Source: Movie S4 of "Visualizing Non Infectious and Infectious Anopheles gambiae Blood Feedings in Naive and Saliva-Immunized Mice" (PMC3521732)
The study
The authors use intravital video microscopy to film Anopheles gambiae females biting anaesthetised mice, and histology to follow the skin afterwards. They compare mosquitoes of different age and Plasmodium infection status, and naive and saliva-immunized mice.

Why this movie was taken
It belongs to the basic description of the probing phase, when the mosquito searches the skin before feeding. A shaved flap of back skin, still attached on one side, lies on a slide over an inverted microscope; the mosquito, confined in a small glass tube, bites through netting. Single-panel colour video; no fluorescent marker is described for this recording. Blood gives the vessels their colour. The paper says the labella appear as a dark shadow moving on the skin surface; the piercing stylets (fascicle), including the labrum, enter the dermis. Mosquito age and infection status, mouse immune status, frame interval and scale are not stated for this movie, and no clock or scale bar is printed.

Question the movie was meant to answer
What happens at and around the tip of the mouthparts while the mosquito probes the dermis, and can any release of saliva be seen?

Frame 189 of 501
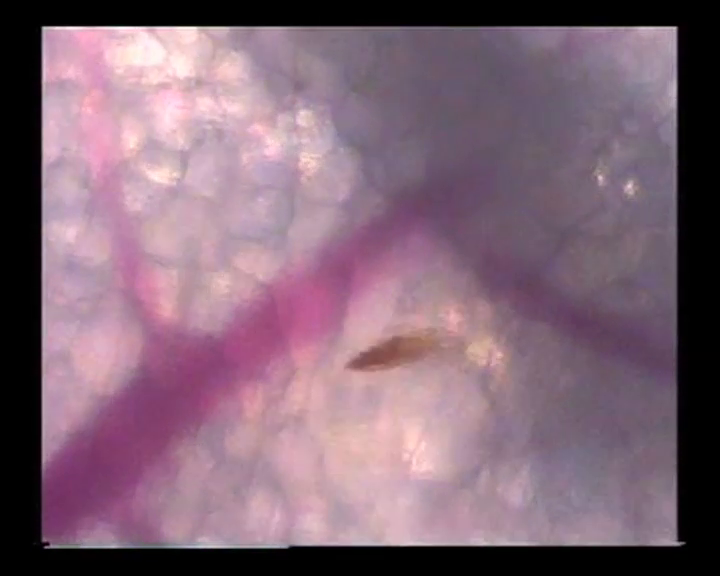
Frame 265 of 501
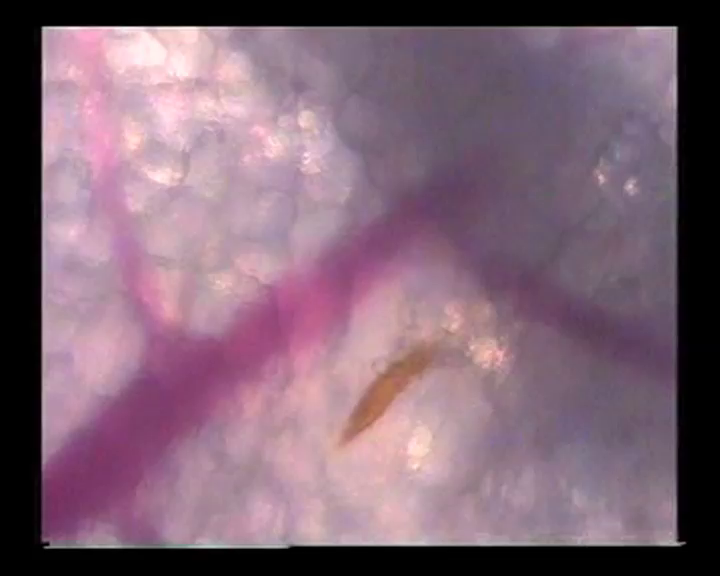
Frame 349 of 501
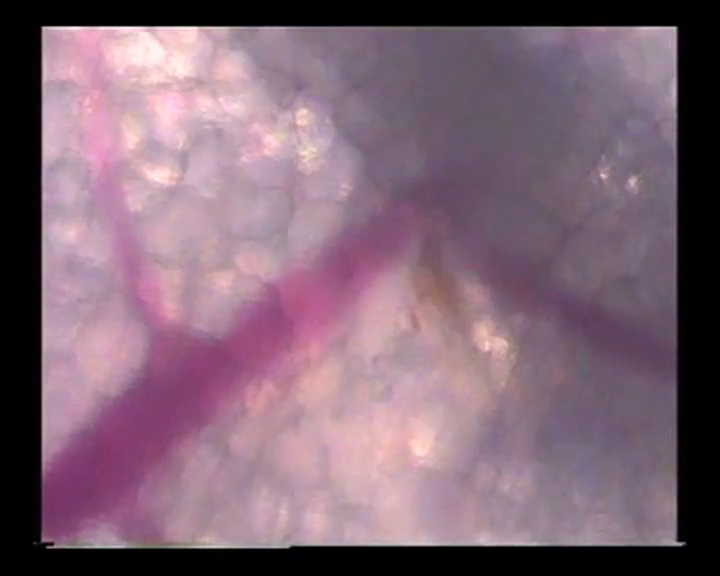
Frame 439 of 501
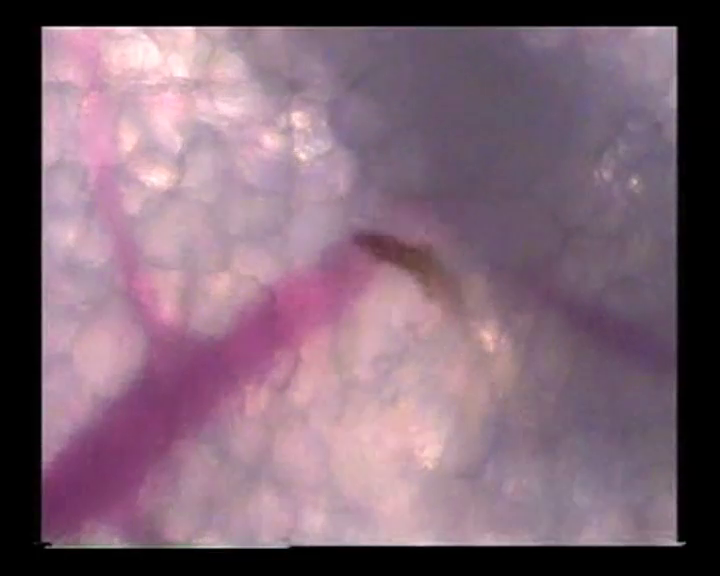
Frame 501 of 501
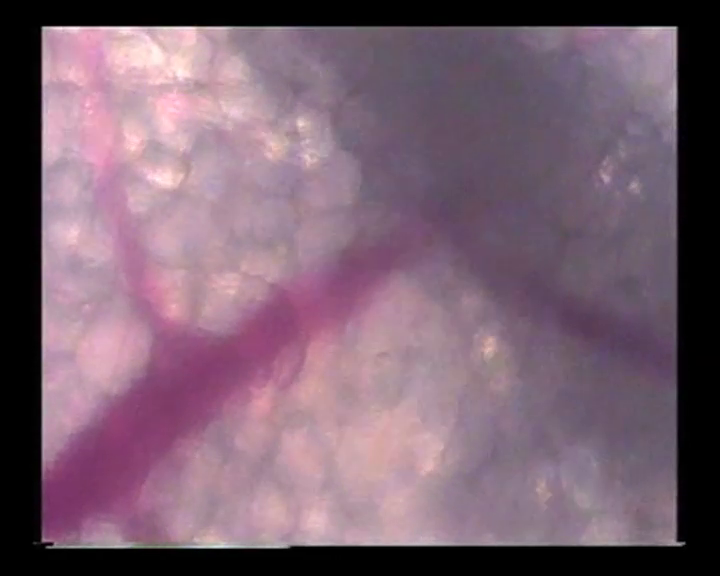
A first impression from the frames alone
Translucent column and rounded bodies left where the stylets have just been. Seen: as the fascicle shortens (frames 206-220), a bluish-grey translucent zone lies ahead of the shrinking brown tip (clear at 215). A small ring-like body then stays beside the new track (229-301). After the next withdrawal the vacated area is an uneven greyish patch with several rounded details (329-443). Before probing, this dermis looked smooth (1-58). Inference: the mosquito may deposit saliva while it withdraws the stylets. That timing differs from release at the forward thrust and would place saliva, or sporozoites in an infected mosquito, along abandoned tracks. Fluid drawn into an empty track, fat droplets from damaged adipocytes or torn matrix would look alike.

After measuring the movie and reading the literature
Bubbles near a probing mosquito's mouthparts, already reported
In one movie of one probing mosquito, three small ring-like bodies and a brief pale-grey patch appear in mouse skin near the piercing mouthparts; the paper already points them out as bubbles that may be saliva, and the movie does not show that they are released during withdrawal.

Whether these bodies are saliva cannot be tested here: there is no label, lipid dye, duct-cut control or depth stack. The back-stroke timing can be checked in part, and the evidence is mixed.

While an Anopheles female probes the dermis beside a vessel, her brown stylets push out, pull back and change direction. The first reader saw a translucent column and rounded bodies where the stylets had been, and suggested saliva laid down during withdrawal.

The structures are there. At frames 206-210 a dark-tipped remnant stays ahead of the retreating tip, becoming a bluish-grey patch at 211-216 and a small dark-edged body by 217-222. The colour change is weak. A ring later lies beside the track: its site matches the ring template at 0.31-0.46 in windows before frame 95 and at 0.77-0.91 from frame 315 on, against a chance 99th percentile of 0.64. Another outline follows the third withdrawal. Drift, repeated frames and general refocus do not explain this; local depth change might contribute.

The timing does not hold up well. Of four retractions, two leave a clear new body, one is ambiguous and one leaves none. The grey colour exceeds its controls in one of four. Of three bodies, the first becomes a ring at about 106-124 with the stylets out and stroking; the second has an uncertain precursor at 211-222, matches only at chance level at 225-300, and looks like a full ring by eye and ring filter at 276-296, near the furthest extension; only the third is first seen after a retraction. Withdrawal also uncovers what opaque stylets hide, so first sight is not first release. Two other movies with withdrawals, S2 and S3, show no similar residue by eye, though optics and sampling differ.

Saliva is plausible; so are displaced fat cells or freed lipid, fluid filling an emptied track, and, for the pointed remnant, a lagging stylet, since separated stylets are visible in Figure 1C and movie S2. The pixels do not separate these.

Above all, the source paper reports it. Its Salivation paragraph describes 'a series of bubbles' around the labrum tip 'during each of its movements', cites this movie and suggests saliva. Figure 2 is from this recording, and panel C's arrows mark the first ring and the body ahead of the retracted tip, the moment singled out here. Kebaier and colleagues reported saliva droplets at probes in mouse ear in 2009. All that is left as new is a timing suggestion that one mosquito's movie does not establish.

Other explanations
(a) Displaced fat cells, freed lipid or torn matrix: about 32%. For: round with bright centre and dark rim; body 1 forms at a junction of cell outlines; rings persist unshrunk. Against: body 2's site is featureless at 56-92. Pixels do not separate this from saliva.
(b) Fluid or air drawn into the emptied track: about 13%. For: the grey patch at 211-216 fills the vacated space and fades in about 6 frames. Against: rings outlast it; the colour test is positive in only 1 of 4 retractions.
(c) Focus or local depth change: about 10%. For: the tissue is displaced by the stylets. Against: far-field sharpness is stable.
(d) A lagging stylet (pale hypopharynx, mandible or maxilla tip), for the dark point and column at 206-216 only: about 35% for that element. For: the apex lies on the fascicle axis; a similar dark remnant at 52-53; stylets separate in S2, at 303-312 here and in Figure 1C. Against: it turns diffuse and a small body remains.
Main explanation with a, b and c sums to 100%.

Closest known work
PMC3521732, the source (opened): same movie, same bodies, same saliva suggestion; differs only in not assigning them to withdrawal. PMC2667259, Kebaier 2009 (opened): intravital video in mouse ear; Video S3 legend reports secreted droplets of saliva at two of three probes. Same: droplets at probe sites. Differs: ear, antibody label, no withdrawal timing in passages read. PMC13568499, Lutzomyia sand flies (opened): labelled saliva, early release often with mouthpart repositioning, ejection often followed by mouthpart closure; different insect. PMC8960802 (abstract only): duct-cut Aedes cannot imbibe blood; relevant as a control. Left as new: only the untested back-stroke timing.

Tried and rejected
Automatic tip tracking loses the fascicle in deep retraction (about 57-80, 316-335), so onset against tip position was judged from frame sheets. Body 1's template had a high baseline (about 0.7) and was not used alone. Body 3's match was brief, so its persistence is not claimed. Ring radii are noisy, so growth of body 2 is not claimed, only that it became distinct. The colour test was repeated at all four retractions and was positive in one. Camera drift, duplicate frames and global refocus were rejected.

